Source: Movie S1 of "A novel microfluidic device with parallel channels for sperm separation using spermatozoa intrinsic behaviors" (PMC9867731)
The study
The authors build a microfluidic chip meant to sort human sperm by their own swimming behaviour. Diluted human semen (1 part semen to 2 parts HTF buffer) is pumped through main channels 500 µm wide and 100 µm deep. Hollow obstacles (outer radius 300 µm) stand along the channel walls, each leading into a narrow curved channel (90 µm wide). They test several flow rates and compare them with flow simulations.

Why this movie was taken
It follows one particle that has no motion of its own, on a flow streamline passing close to an obstacle's outer wall. Single-panel, greyscale, unlabelled light microscopy with a Dino-Lite microscope (700X); the paper states 30 frames per second for its recordings. The blue line is presumably the tracked pathline of that particle. There is no printed clock or scale bar; the flow rate, the flow direction and the kind of particle are not stated, and it is not certain that playback is real time.

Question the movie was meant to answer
What path does a particle without its own motion take near the obstacle and its narrow channel?

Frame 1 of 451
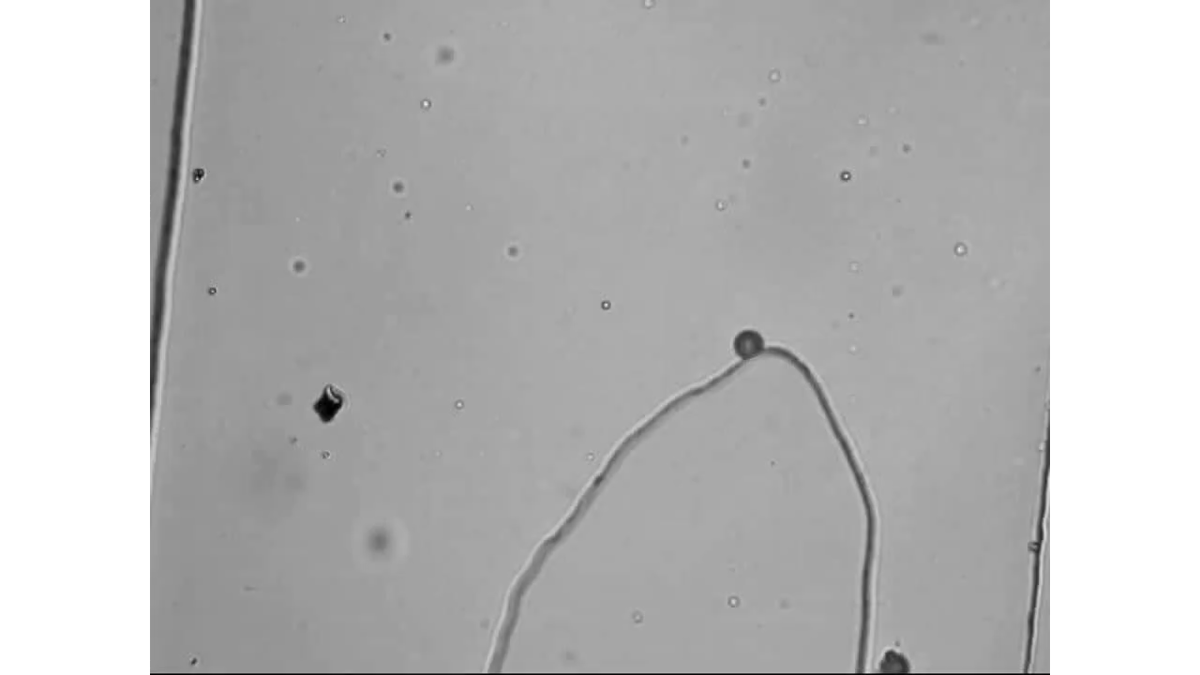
A sorting chip that uses swimming behaviour to separate human sperm is at work here, carrying only a sparse suspension. The chip is normally fed diluted semen, in which motile sperm mix with dead or immotile sperm, round cells (leukocytes, immature germ cells) and debris; how this sample was prepared is not stated. At this scale viscosity dominates and flow is laminar, so anything that cannot swim is carried along its streamline. In other work, motile human sperm turn upstream in shear (rheotaxis) and swim along walls (PMC4031982), so a side channel could collect them while passive material is swept past. This movie tests the passive half of that logic, a baseline against which swimming can be recognised.

The obstacle's rounded tip projects into the channel, with the broad main stream on one side and, on the other, a gap to the channel wall that is probably the narrow channel's mouth. A dark sphere touches the wall near the tip. If the channel walls are 500 µm apart, it is roughly 15–20 µm across, far larger than a sperm head (about 5 µm long), so it may be a round cell, a bubble or debris. Smaller specks are scattered around; no tails are resolved, so I cannot call them sperm. No pathline is drawn yet, and one frame cannot show flow direction, motility or whether the sphere is stuck.

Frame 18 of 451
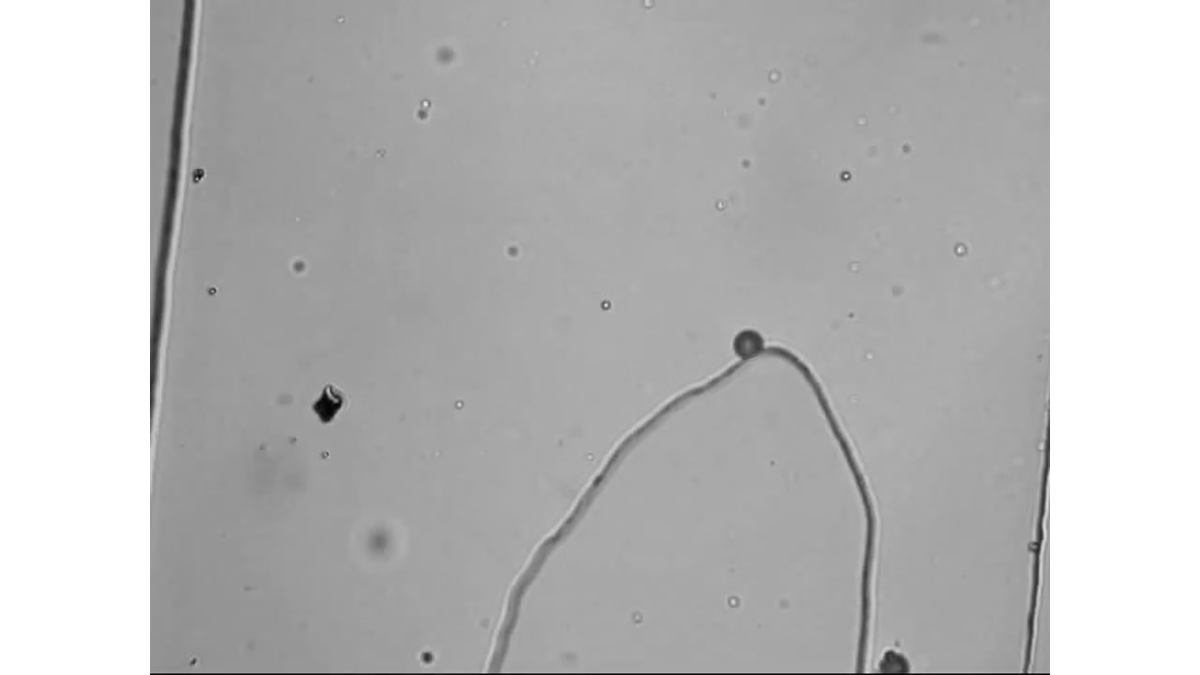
The fluid is carrying suspended material along the main stream, from the flank of the obstacle toward and beyond its tip, which settles the direction of flow on this side. The gap therefore opens downstream, so a sperm using it as an entrance would have to turn back against the stream. One out-of-focus body drifts steadily downstream for about 45 µm (assuming the 500 µm wall spacing), while a fainter speck on a similar heading travels roughly seven times faster. A new dark body has also just entered upstream. Such unequal speeds fit laminar flow in a 100 µm deep channel, where fluid is fastest at mid-depth and nearly still against floor and roof, so the slow body is probably near one of those surfaces. Nothing I can follow clearly moves upstream, so this looks like passive transport, though swimming with the current cannot be excluded.

The sphere at the tip and most specks stay fixed, so they are probably stuck to the chip surfaces or, for some, lie on the optics. Whether flow turns into the gap is still unclear.

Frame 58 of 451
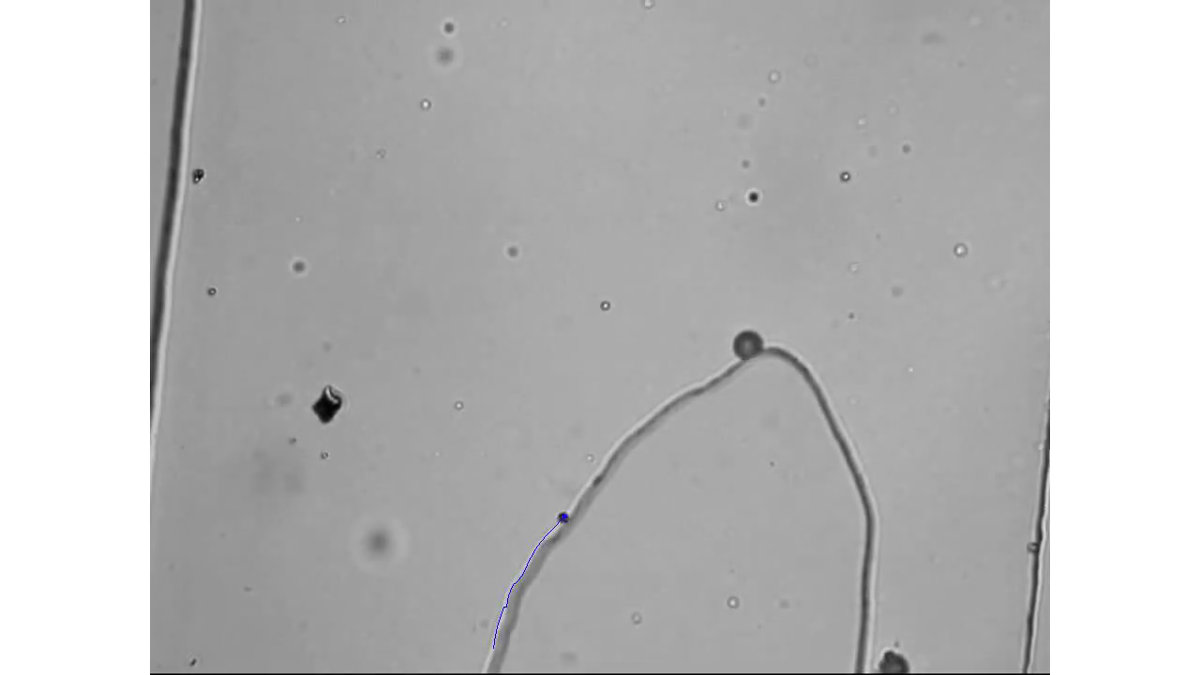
The fluid now carries the tracked particle along the obstacle's outer wall, on a path that bends with the wall itself, as expected for a body with no propulsion held on the innermost streamlines. It covers about 5 µm per frame (same assumed scale), roughly half the speed of the dark body that had just entered when it passed the same flank farther out in the stream. That gap fits no-slip drag at the wall. At real-time 30 frames per second the particle would move near 160 µm/s, well above the mean of about 54 µm/s measured for human sperm in low-viscosity fluid (PMC4031982), so flow probably dominates here.

The dark body slows and veers toward the gap side as it passes the obstacle's tip, showing that the stream spreads and decelerates where the channel widens. The slow drifter from earlier has stopped, probably by catching on the floor or roof, which supports its near-surface position. Whether the tracked particle enters the gap remains open.

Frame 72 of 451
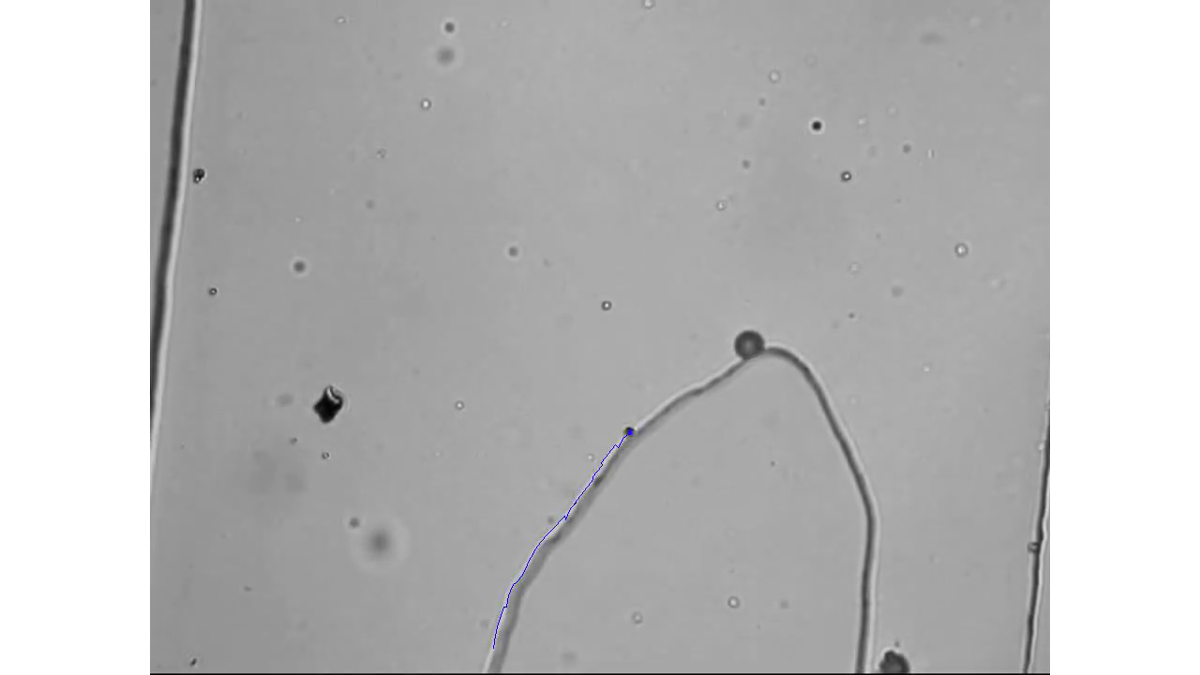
The fluid continues to carry the tracked particle along the obstacle's outer wall. It slows to about 4.5 µm per frame (same assumed scale), down from roughly 5, as expected where the channel widens toward the tip and the same flow spreads over a larger cross-section. Near 135 µm/s at real time, this is within reach of a fast sperm, so speed alone no longer argues against swimming. Nor does hugging the wall, since motile sperm also follow boundaries. What favours passive transport is that the particle travels downstream with everything else, whereas sperm near walls in moderate shear tend to turn upstream. The brief halts it shares with the dark body beyond the tip are repeated images and say nothing about sticking, pulsing flow or propulsion.

The dark body now makes only about 4 µm per frame and keeps drifting past the gap, on a slant toward the opposite wall, while a new speck farther out in the narrower upstream stretch runs about three times faster. The tracked particle has not left the wall, and the stationary sphere lies about 85 µm ahead on its path.

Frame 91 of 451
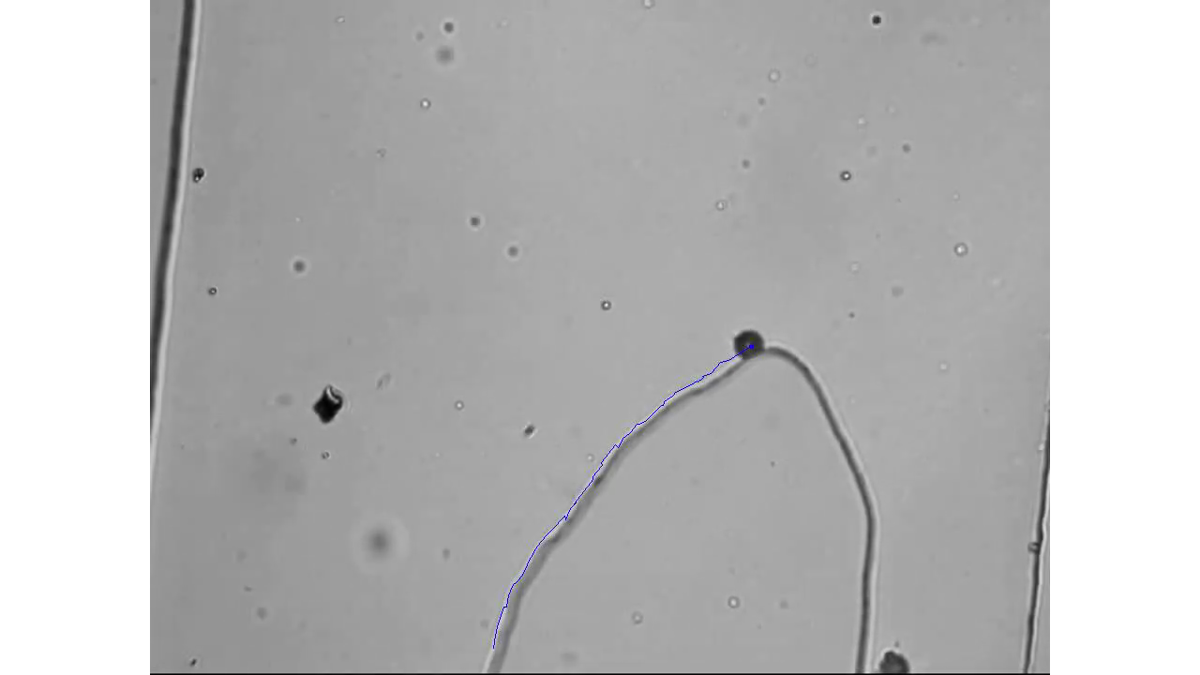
The flow has now carried the tracked particle along the wall to the stationary sphere, and the two overlap in projection. The particle covers about 85 µm at an average 4.5 µm per frame (same assumed scale) and does not brake on approach, even over the last few frames. The sphere stays anchored. Whether the particle has struck it or is passing above or below it in the 100 µm deep channel cannot be told yet.

A fainter particle on nearly the same route travels almost twice as fast and closes up behind it, probably because it rides slightly farther from the wall or nearer mid-depth, where viscous drag holds the fluid back less. A newly arrived elongated body moves about 19 µm per frame once repeated images are allowed for, which at real time is over 500 µm/s, far beyond sperm swimming, and must be flow. The older dark body continues downstream, so nothing followed has entered the gap.

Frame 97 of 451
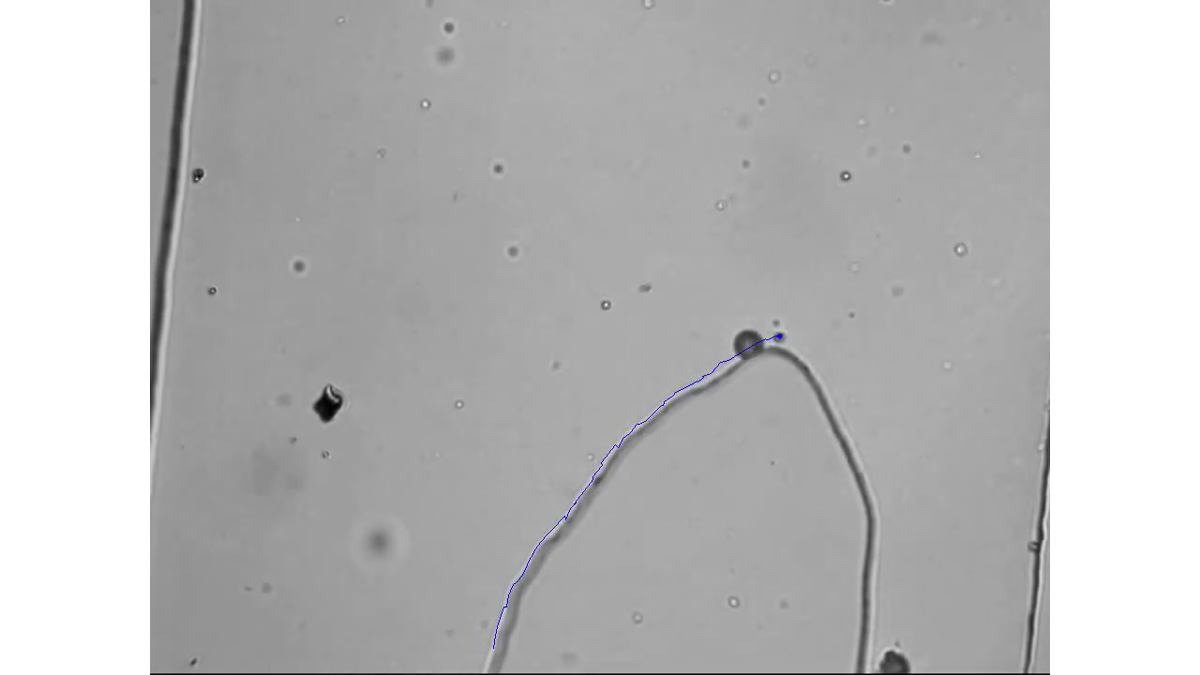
The flow carries the tracked particle past the anchored sphere instead of leaving it stuck there. The particle crosses the sphere's image and reappears beyond it, so it probably passed above or below the sphere, or slid over its surface. The fainter follower skirts the sphere's outer side and draws level, about 8 µm farther from the wall (same assumed scale). The sphere does not budge, so it probably adheres to the chip.

The particle now averages about 3 µm per frame while a dark body in the open stream makes about 5, so its slowing is probably local: drag from the sphere and wall, plus weak flow around the rounded tip. The elongated body keeps moving much faster, slowing slightly toward the wider region, as carried material should.

The particle is rounding the tip toward the gap side, but has not entered the gap.

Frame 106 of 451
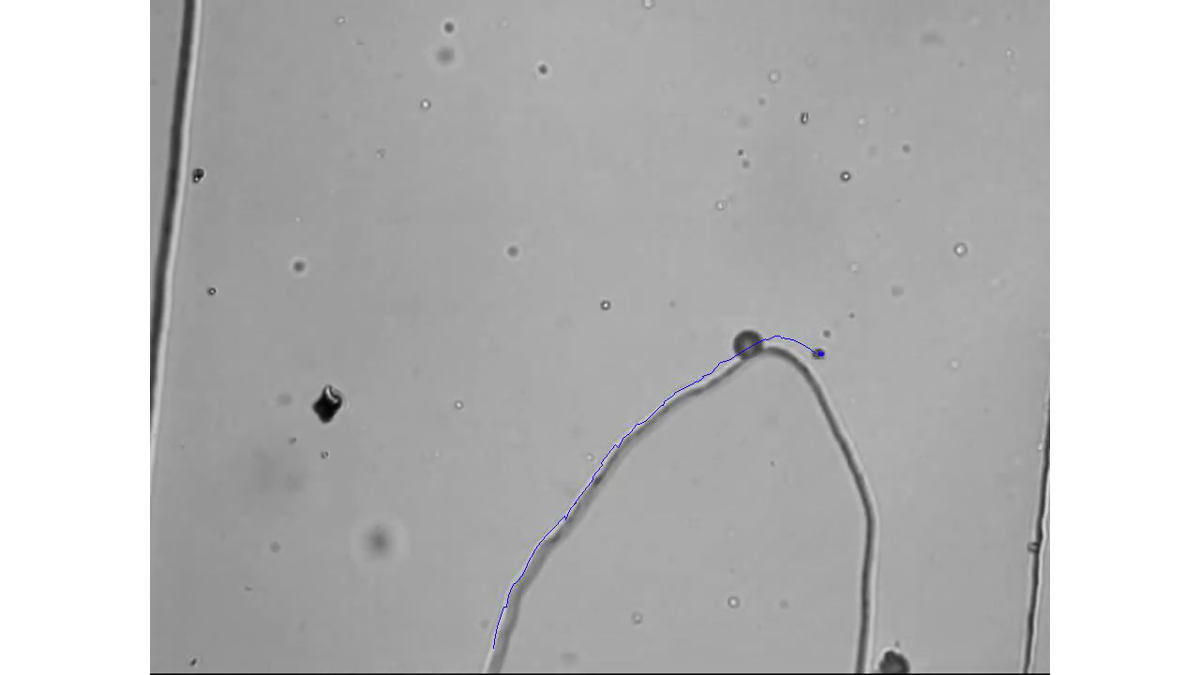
The stream is now turning around the obstacle's tip, and the tracked particle turns with it, starting down the gap side along a smooth arc. It still covers only about 3 µm per frame (same assumed scale) while the dark body in the open stream makes about 7, although the anchored sphere is now behind it. Weak flow in the lee of the tip therefore explains the slowing better than drag from the sphere.

The particle's path bends less sharply than the wall, and its fainter companion pulls slightly ahead as their separation widens from about 8 to 12 µm. That is what neighbouring streamlines do as flow spreads and slows, without either body swimming.

The elongated body slows to about 14 µm per frame, from about 17, while changing orientation, consistent with passive tumbling in shear. It is close to sperm-head size, but no tail is resolved. The particle lies beside the gap's approach; whether it will enter or cross remains open.

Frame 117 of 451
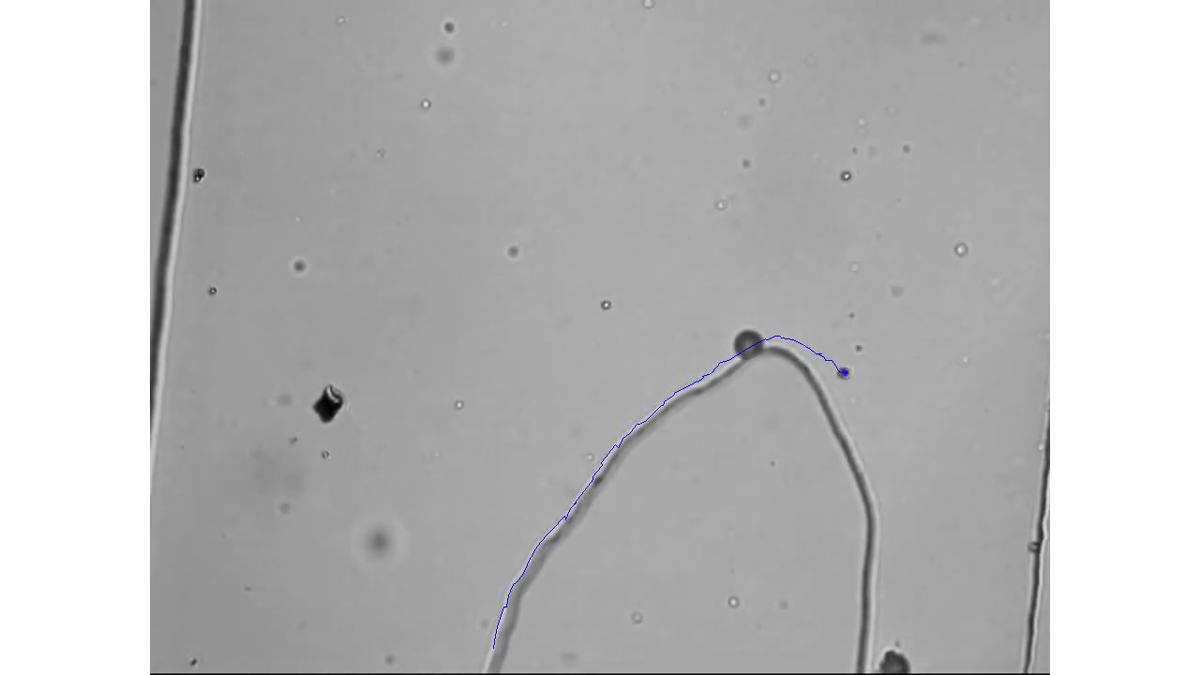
The fluid carries the tracked particle deeper into the sheltered region behind the obstacle's tip, where flow weakens further. Its speed falls to about 1.7 µm per frame (same assumed scale), from about 3, and its companion slows to nearly the same pace, so weakening flow fits better than adhesion. A fresh speck farther out still makes about 13 µm per frame and continues downstream, as the dark and elongated bodies did before leaving the field.

The particle heads partly into the gap side but does not hug the wall: its distance from the obstacle grows from about 13 to 20 µm. Its separation from the companion widens to about 16 µm, still consistent with passive bodies on spreading streamlines.

At real time, the particle now moves near 50 µm/s, within the usual range of motile human sperm. A swimmer here could therefore probably redirect itself or hold against the current, whereas this particle shows no such turn. Entry into the narrow channel remains undecided.

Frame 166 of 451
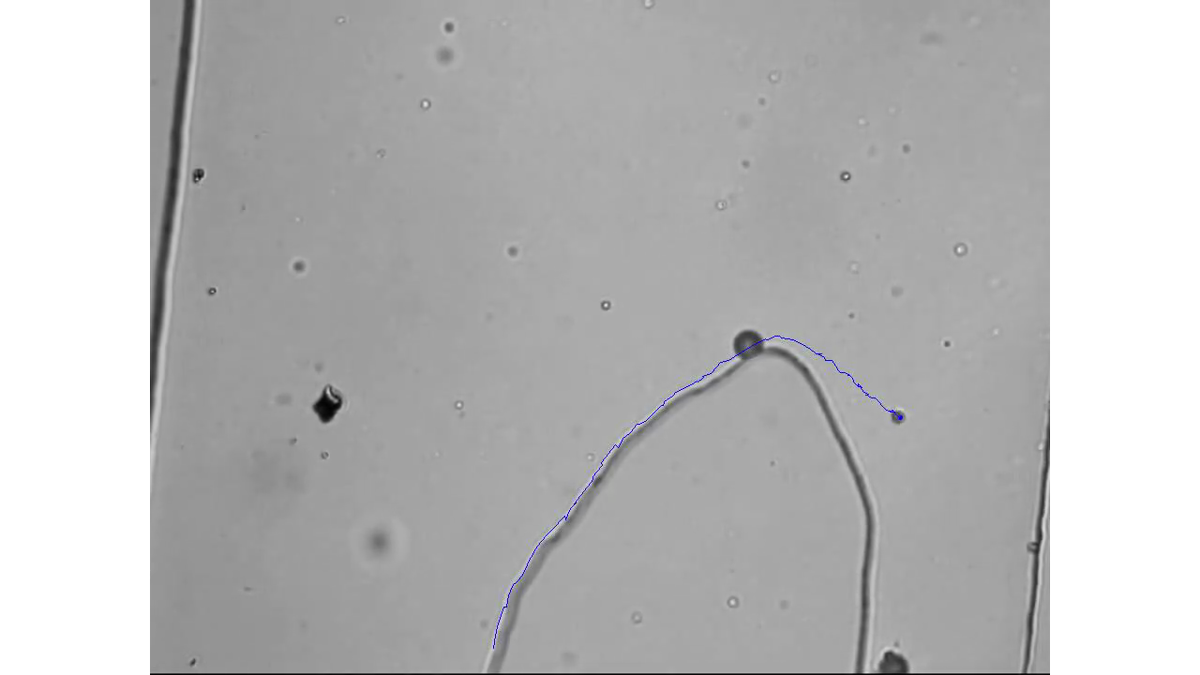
The fluid in the shelter behind the obstacle is nearly stagnant and appears to bend back toward the main stream. The companion, which had been dipping toward the gap, levels off and then turns downstream, away from it, on a smooth arc. Two streamlines that were close together are fanning apart: separation from the tracked particle grows from about 16 to 49 µm (same assumed scale).

The tracked particle keeps heading obliquely toward the gap, but its path begins to flatten too. Its speed falls from about 1.0 to 0.6 µm per frame, and it ends about 35 µm from the obstacle wall. The gap measures roughly 90 µm, matching the narrow channel's stated width and supporting both the scale and its identity as the mouth.

Little through-flow probably enters the narrow channel, so passive bodies are carried past. At real time the particle moves near 20 µm/s, slow enough for many motile sperm to outswim. It remains outside, its fate unsettled.

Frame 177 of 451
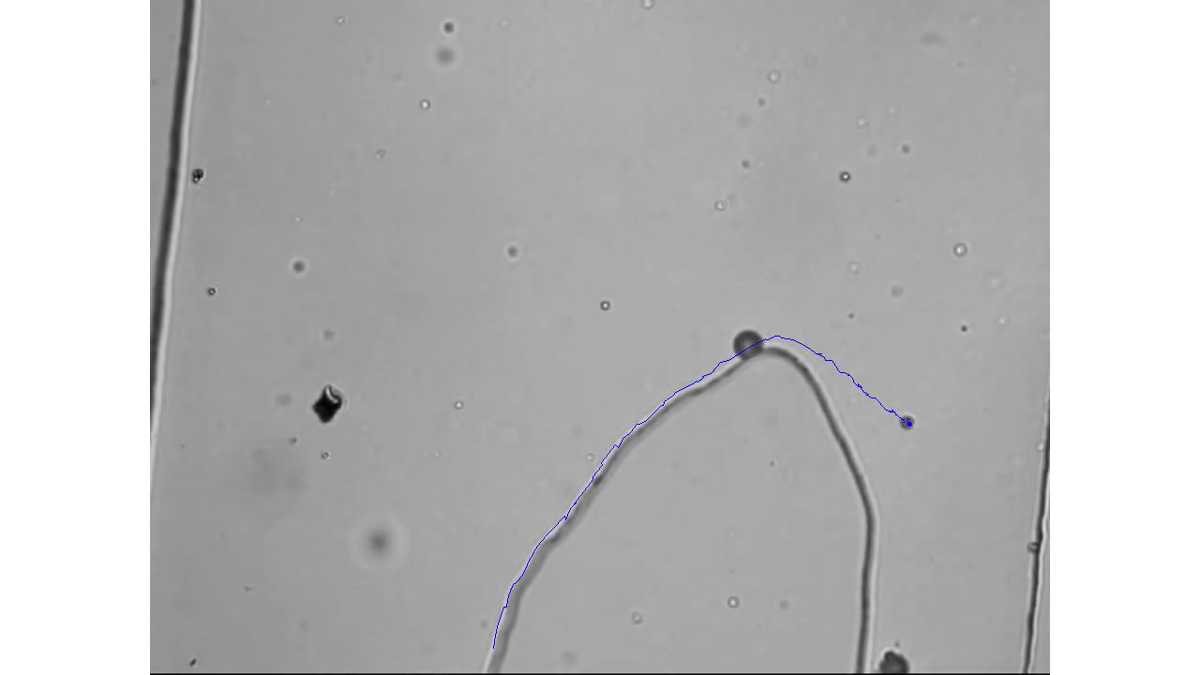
The stream still fans apart in the shelter behind the obstacle, and the tracked particle creeps on without being drawn decisively into the narrow channel. It covers about 7 µm over this interval (same assumed scale), near 0.6 µm per frame, so its slowing has levelled off. That displacement is too steady and too large for Brownian motion in a body several micrometres across, so weak flow is probably still carrying it. Its path is a little flatter than before and lies about 39 µm from the obstacle wall, up from 35.

The companion keeps turning downstream and moves about twice as fast, widening their separation to about 64 µm. It has entered the region where the main stream drags the sheltered fluid along, while the tracked particle has not. In the main stream, an out-of-focus body drifts downstream at about 1.8 µm per frame, so slow transport is not unique to the shelter. The tracked particle has neither reversed its approach nor entered the gap.

